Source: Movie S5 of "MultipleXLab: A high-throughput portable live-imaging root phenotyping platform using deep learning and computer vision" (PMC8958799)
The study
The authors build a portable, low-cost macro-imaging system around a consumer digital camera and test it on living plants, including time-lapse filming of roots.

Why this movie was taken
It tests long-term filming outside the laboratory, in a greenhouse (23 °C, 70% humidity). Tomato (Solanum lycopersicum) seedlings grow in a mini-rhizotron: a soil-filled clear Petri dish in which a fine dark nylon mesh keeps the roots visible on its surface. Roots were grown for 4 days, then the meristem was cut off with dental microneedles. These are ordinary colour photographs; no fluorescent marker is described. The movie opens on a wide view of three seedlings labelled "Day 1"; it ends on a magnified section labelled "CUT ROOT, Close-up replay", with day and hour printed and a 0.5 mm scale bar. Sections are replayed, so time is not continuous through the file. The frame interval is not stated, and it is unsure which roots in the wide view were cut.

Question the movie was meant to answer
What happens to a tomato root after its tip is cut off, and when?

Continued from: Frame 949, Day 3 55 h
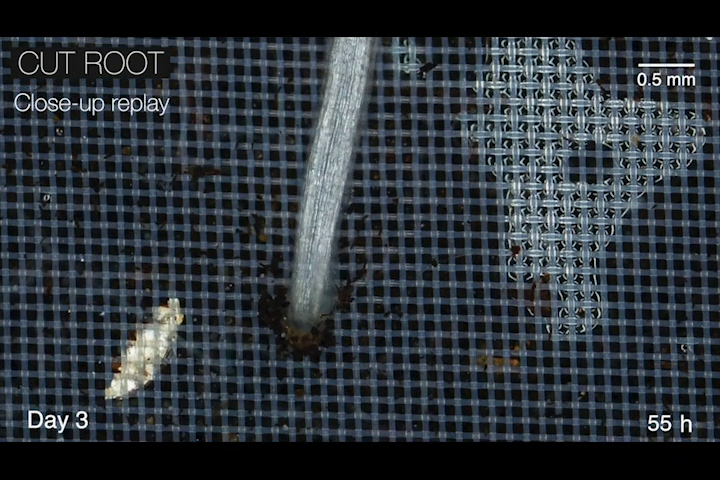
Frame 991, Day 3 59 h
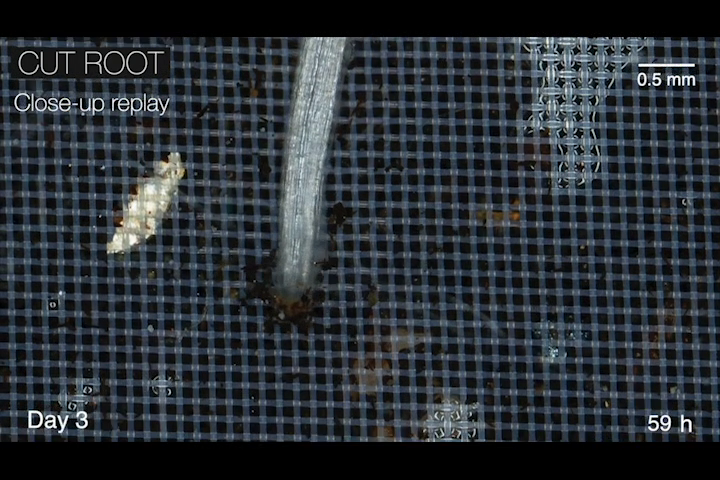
The cut root keeps elongating strongly after its labelled regeneration phase, so its tip is still supplying cells that take up water and expand. Measured against the fixed pale particle beside it, the tip advances about 1 mm in 4 h, again roughly 0.25 mm/h with the same scale-bar doubt, in fairly even steps. The root now moves through continuous wet contact, well away from the large pocket, yet goes no faster than when it crossed pockets. That weakens my idea that patchy moisture was setting its pace.

Growth continues to turn toward vertical, from about 9° off to roughly 6°. A gradual bend with no visible obstacle adds modest support for working gravity-sensing cells, probably in a rebuilt or surviving cap, though hidden soil could also guide it.

Most of the soil collar travels with the translucent end, but one clump drops behind on the flank at about 58 h, as might happen when mucilage or cap cells shear away. No hairs, laterals or thickening appear.

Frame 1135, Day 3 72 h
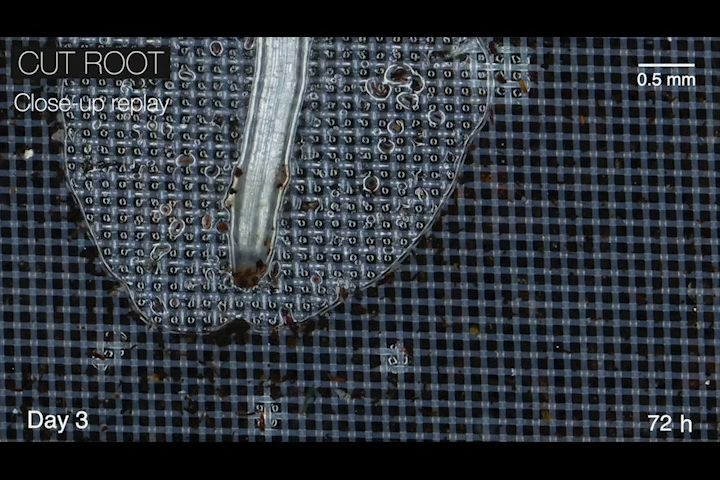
The cut root finishes the replay growing faster, so its tip is working well. Against fixed soil its end advances about 3.6 mm in 13 h. The pace stays near 0.23 mm/h until about 66 h, then rises to 0.32 and, after 69 h, to nearly 0.4 mm/h; because the bar reads about a quarter too high beside the views before 49 h, that is a real rise from about 0.2 to 0.3. A stump living on leftover expansion would fade, so a replenished meristem is almost certainly feeding new cells, though these frames cannot show its stem cells.

Growth is nearly vertical from about 63 to 69 h, as expected if gravity sensing has returned. Then, from about 70 h, the last millimetre swings more than 20° off vertical, pulling away from a clump of grains on its outer flank while the surroundings are still wet. Unequal expansion near the tip or contact with those grains could cause this.

The swing sheds much of the soil collar, exposing a short translucent cone beyond the opaque cell files that suits a rebuilt tip better than the earlier blunt end, although grains still cover the extremity. Only afterwards, between 71 and 72 h, a large pocket opens abruptly around the root, matching the middle root in the wide view. The exposed flanks carry only a thin water film, without visible hairs or laterals.

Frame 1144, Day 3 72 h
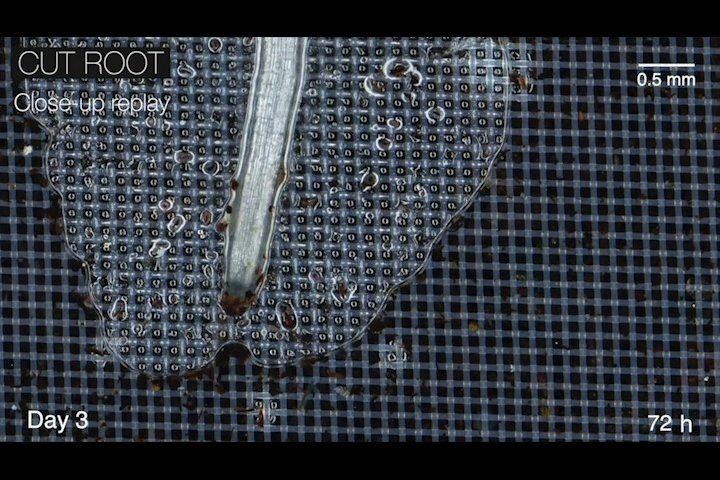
The cut root is still elongating. Its tip advances about 0.3 mm against fixed soil flecks while the clock stays at 72 h, in probably well under an hour, so it is at least keeping its recent fast pace. A grain stuck to the flank about 1 mm behind the tip moves less than half as far. If it marks the surface, most of this growth comes from cells expanding within the last millimetre, the normal place for elongation behind a working meristem.

The tip continues the swing that began before the pocket opened and moves farther from vertical, with little shift in older tissue. That favours unequal expansion near the tip over a shift of the whole root. Contact with grains or a moisture gradient could bias it, so gravity is not the only control; lack of support inside the pocket cannot have started the bend.

The pocket widens ahead of the tip, consistent with water uptake or drying, yet growth continues, so water probably arrives through older tissue or the soil-facing side. Soil still hides any rebuilt cap, and no lateral has taken over.

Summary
A tomato root elongates because its tip meristem supplies cells that take up water and expand just behind it, while a cap senses gravity and older epidermis makes root hairs. All three unbranched primary roots grow from Day 1 to 72 h, and none is seen to shorten. On Day 1 both roots labelled as cut gain at least as much as the control. From Day 2 the control pulls away: the middle root makes about three-quarters of its distance by 29 h and less than half its pace by 43 h, and the right root less still until about 54 h. The control runs straight down, whereas both treated roots wander off vertical, the right one by about 35° to either side. In close-up, the cut root is the middle one. On one common magnification (the unchanged scale bar reads about a quarter too high after 48 h) it advances at 0.2 to 0.25 mm/h from 25 h, dips to about 0.16 between 39 and 42 h, holds near 0.2 until about 66 h, and reaches about 0.3 by 72 h. The authors label regeneration from 48 h to 53 h. The right root also quickens after about 66 h.

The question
The movie answers this partly. The cut root keeps elongating, makes roughly 10 mm of new length between 25 and 72 h, and shows no visible lateral replacing it. That is far more than leftover expansion should provide, so dividing cells must have survived or been restored. No tissue change marks the caption's start or end at 48 and 53 h. The best visible sign is direction. The root leans 7 to 15° for most of 30 to 52 h, about 5° to 59 h, and is nearly vertical from about 63 to 69 h. In Arabidopsis, removing the columella abolishes gravitropism and its return is used to score regeneration (PMC5011479). The later rise in pace and the cone-shaped end exposed at 70 to 72 h agree. The cut, its depth and its time are never visible: it could precede the film or fall in the gap before Day 2, when the plate was probably handled and the control took the lead. Soil hides the tip, and two treated plants beside one control cannot separate injury from ordinary variation.

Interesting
First, the middle root shows only a thin, ragged edge at 72 h, while the control and right root bear hairs several root widths long. It grew in wet contact until 71 h, whereas their hairs lie in air pockets, so local wetness may suppress or hide hairs; wounding could also delay epidermal maturation. Confidence in wounding is low, because the right root was also labelled as cut. Comparing hairs at equal tissue ages in cut and uncut roots under controlled moisture would test this.

Second, the cut root becomes nearly vertical by 63 h, then swings more than 20° away from about 70 h, while still in wet soil and before its pocket opens. Gravity sensing may be working but overridden by contact or unequal growth. The bend is clear but its cause is a guess. Rotating plates, staining cap starch and imaging an auxin reporter would help.

Third, pockets follow several roots and often close at advancing tips. Roots may draw down water behind while rewetting contact ahead. This could matter for healing: in wounded tomato and Arabidopsis shoot tissues, high local water favours root regeneration and low water favours callus (PMC12283381), though whether that holds for cut root tips is untested here. Confidence is moderate for the association and low for the mechanism. Dye tracing, shoot removal and an inert fibre control would separate uptake from mesh lifting.

